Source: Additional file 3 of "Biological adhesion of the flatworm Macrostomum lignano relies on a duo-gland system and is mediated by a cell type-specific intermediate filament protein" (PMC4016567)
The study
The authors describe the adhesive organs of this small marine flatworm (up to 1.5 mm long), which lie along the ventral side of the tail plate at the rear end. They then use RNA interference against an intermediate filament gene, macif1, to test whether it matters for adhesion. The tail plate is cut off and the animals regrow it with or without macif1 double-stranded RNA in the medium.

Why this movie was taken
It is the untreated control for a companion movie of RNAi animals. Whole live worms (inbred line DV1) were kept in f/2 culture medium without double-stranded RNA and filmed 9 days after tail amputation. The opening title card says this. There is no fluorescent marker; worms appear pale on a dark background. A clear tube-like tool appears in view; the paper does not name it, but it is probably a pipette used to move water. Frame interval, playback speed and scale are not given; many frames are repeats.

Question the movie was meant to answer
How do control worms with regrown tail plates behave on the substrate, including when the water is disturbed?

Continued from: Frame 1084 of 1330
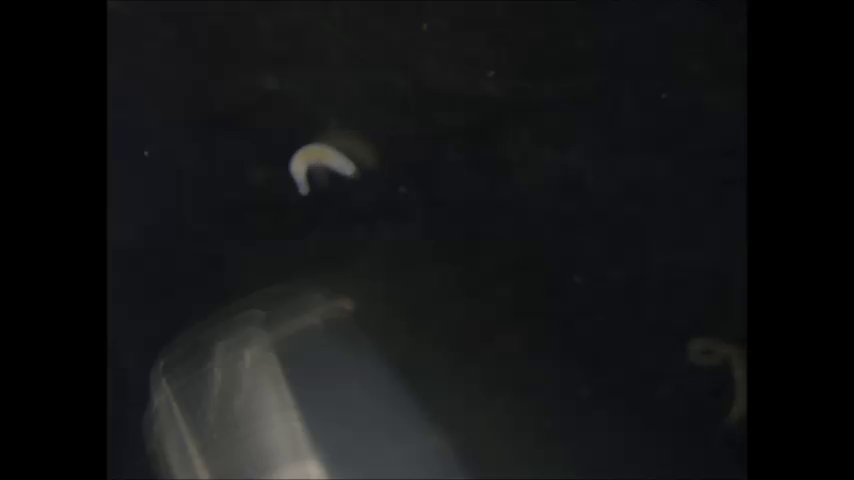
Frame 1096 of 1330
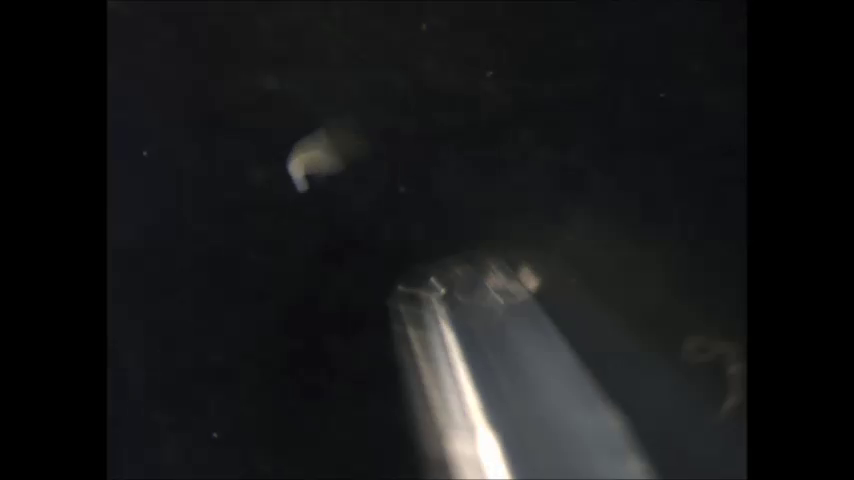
The worm is probably meeting a new push of water, and its regrown tail plate holds while the rest of the body is flung about. At first the change is mild: the arch flattens and the free end points further outward. Then the free half smears into a broad fan reaching away from the tube mouth, which means a swing too fast for the frame to freeze, or two postures blended together. The tail lobe stays sharp and keeps its distance from the specks, so the bend is concentrated just above the glued region, where the anchor cells should be carrying the pull.

The speed, after such slow exploration, and the direction away from the tube fit drag better than spontaneous bending, though a quick muscular recoil is possible. The tube is itself sweeping past, so its motion, not only a jet, could be moving the water. No particle traces the flow, and no release is visible.

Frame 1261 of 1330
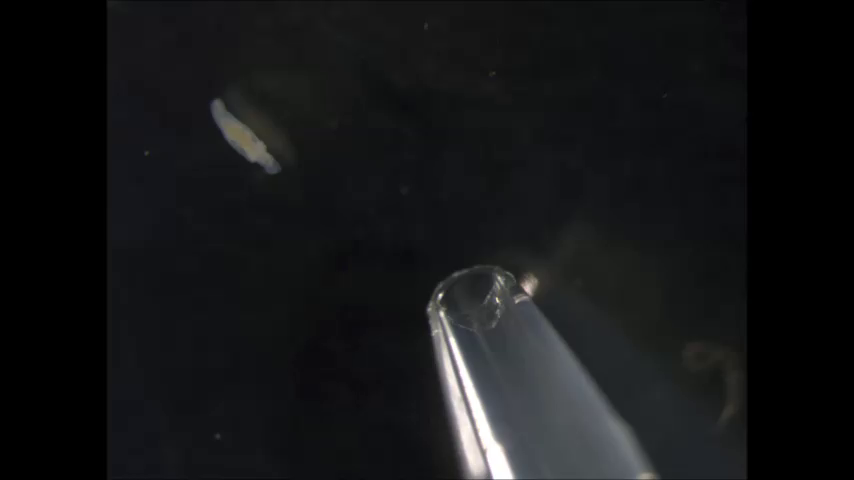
The worm survives stronger swings in both directions without being carried off, but its regrown tail changes place. The body is first whipped round to the tube side, where it lies bent while the tail tip still holds its old spot. That swing toward the mouth may be suction, though muscle could also bend it.

The body is then thrown to the far side and draws up plump, and in that one move the pale tail lobe lands nearly one body width farther from the mouth. Nearby specks do not move, and the lobe then stays at the new spot while the body bends elsewhere. Flexible tissue should spring back, so part of the adhesive rim probably slid or let go and stuck again at once. With many separate organs, some could release while others hold, though single organs are not visible here.

The worm next stretches toward the tube, is flung away again with the tail still close to its new place, curls, and finally lies nearly straight, pointing away. By then slower creep has brought the total shift to about one and a half body widths. The bright flake beside the mouth is fixed to the tube rim, so it cannot report flow here.

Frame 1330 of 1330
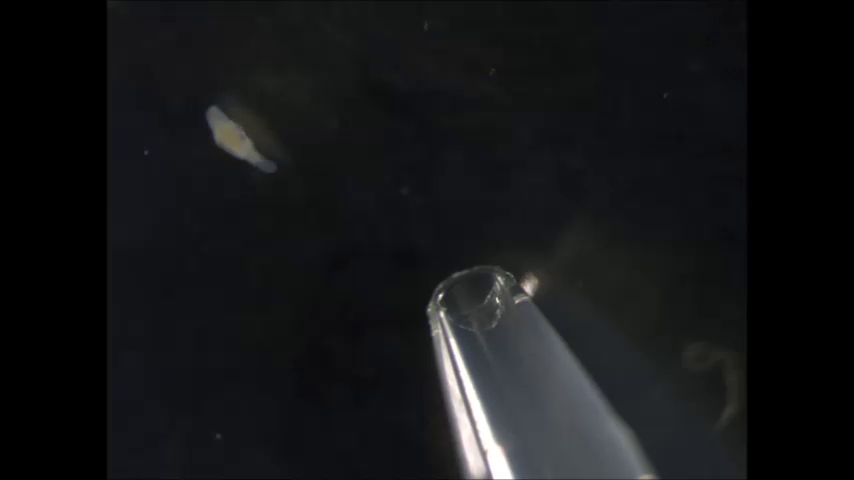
The worm ends the movie still held by its regrown tail, so this control's new adhesive organs keep working through a long run of bending and probable water pulses. Its tail tip wavers by only a fraction of a body width relative to the nearby specks and shows no steady creep. It also does not return to where it was held before it shifted, although the body now bends freely around it. A lasting new position fits re-sticking or sliding of the adhesive rim better than stretched tissue.

Around this anchor the free end bends to one side, curls into a C and lengthens, probably through alternating one-sided muscle contraction. The body then swings over to lean away from the tube mouth and draws up plump, while the pale tail stays thin and drawn out. A faint double posture just before suggests this change was fast, fitting a pulse followed by whole-body contraction, but no free particle shows flow here.

Intermediate filaments probably help bear this load, but only the comparison with macif1 RNAi worms can show that.

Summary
*Macrostomum lignano* sticks with small tail organs in which gland cells secrete glue and a probable releasing agent, while anchor cells carry load into the body. Nine days after amputation, these untreated worms behave as if they have rebuilt working organs. No frame interval is given, so times are frame numbers.

In the group (about 82–241), worms bend and stretch by muscle, and one holds by its tail from about 151, then departs near the "release" label (190–193). In the pair (about 250–520), one worm attaches, swings and contracts around its tail, releases at about 412–424, then sticks again. Its neighbour keeps hold, though its tail shifts by nearly half a body width around 424–442.

From 547, a lone worm faces probable water pulses from a tube. During the first tube placement its body is flung away from the mouth about seven times (568–955), usually shortening afterwards, while the tail stays in place. A loose flake jerks outward at several of these swings and vanishes at the last. After the tube returns, one strong swing (1126–1132) shifts the tail by nearly a body width, about one and a half widths in all by 1261. The worm is never carried off.

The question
Control worms with regrown tails attach, pull against the hold, release and reattach, and resist moving water. The movie answers the substrate part clearly: frames 151–193 and 286–517 show tail-anchored swinging, release and renewed attachment. It answers the disturbance part for one worm. The flake shows that water moved in the first placement, but its force is unknown, and in the second placement flow is only inferred. The movie does not prove that "all individuals adhere", because contacts in the tangle are hidden. Nor can controls alone show what macif1 does. In the companion RNAi movie a worm is drawn into the tube, a striking contrast, although flow and distance are not matched.

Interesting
1. The lone worm's tail changes place in one swing without the worm being lost (1126–1132), and does not return. Some organs may let go while others hold, or the tail may re-stick rapidly. I am sure of the shift, unsure of the cause. High-speed imaging from below, with staining of glue footprints, could separate these.

2. The worm is flung first and shortens only afterwards (for example 631–658, 766–778, 814–820), and did not draw up when the tube merely returned (1084). Contraction may be a flow-sensing reflex that lowers drag. Confidence is moderate: tilting changes apparent length, and elastic recoil is possible. Timed pulses with tracer beads, compared with a still tube and with muscle-relaxed worms, would test it.

3. One worm held through strong contraction, released, then soon stuck again (286–517). Release is probably triggered actively rather than forced by pull, as later work also argues, since relaxed worms still let go (PMC6410801). That work also saw worms use different organs in turn. Whether the second hold here used the same organs is unknown; footprint staining after each attachment would show it.

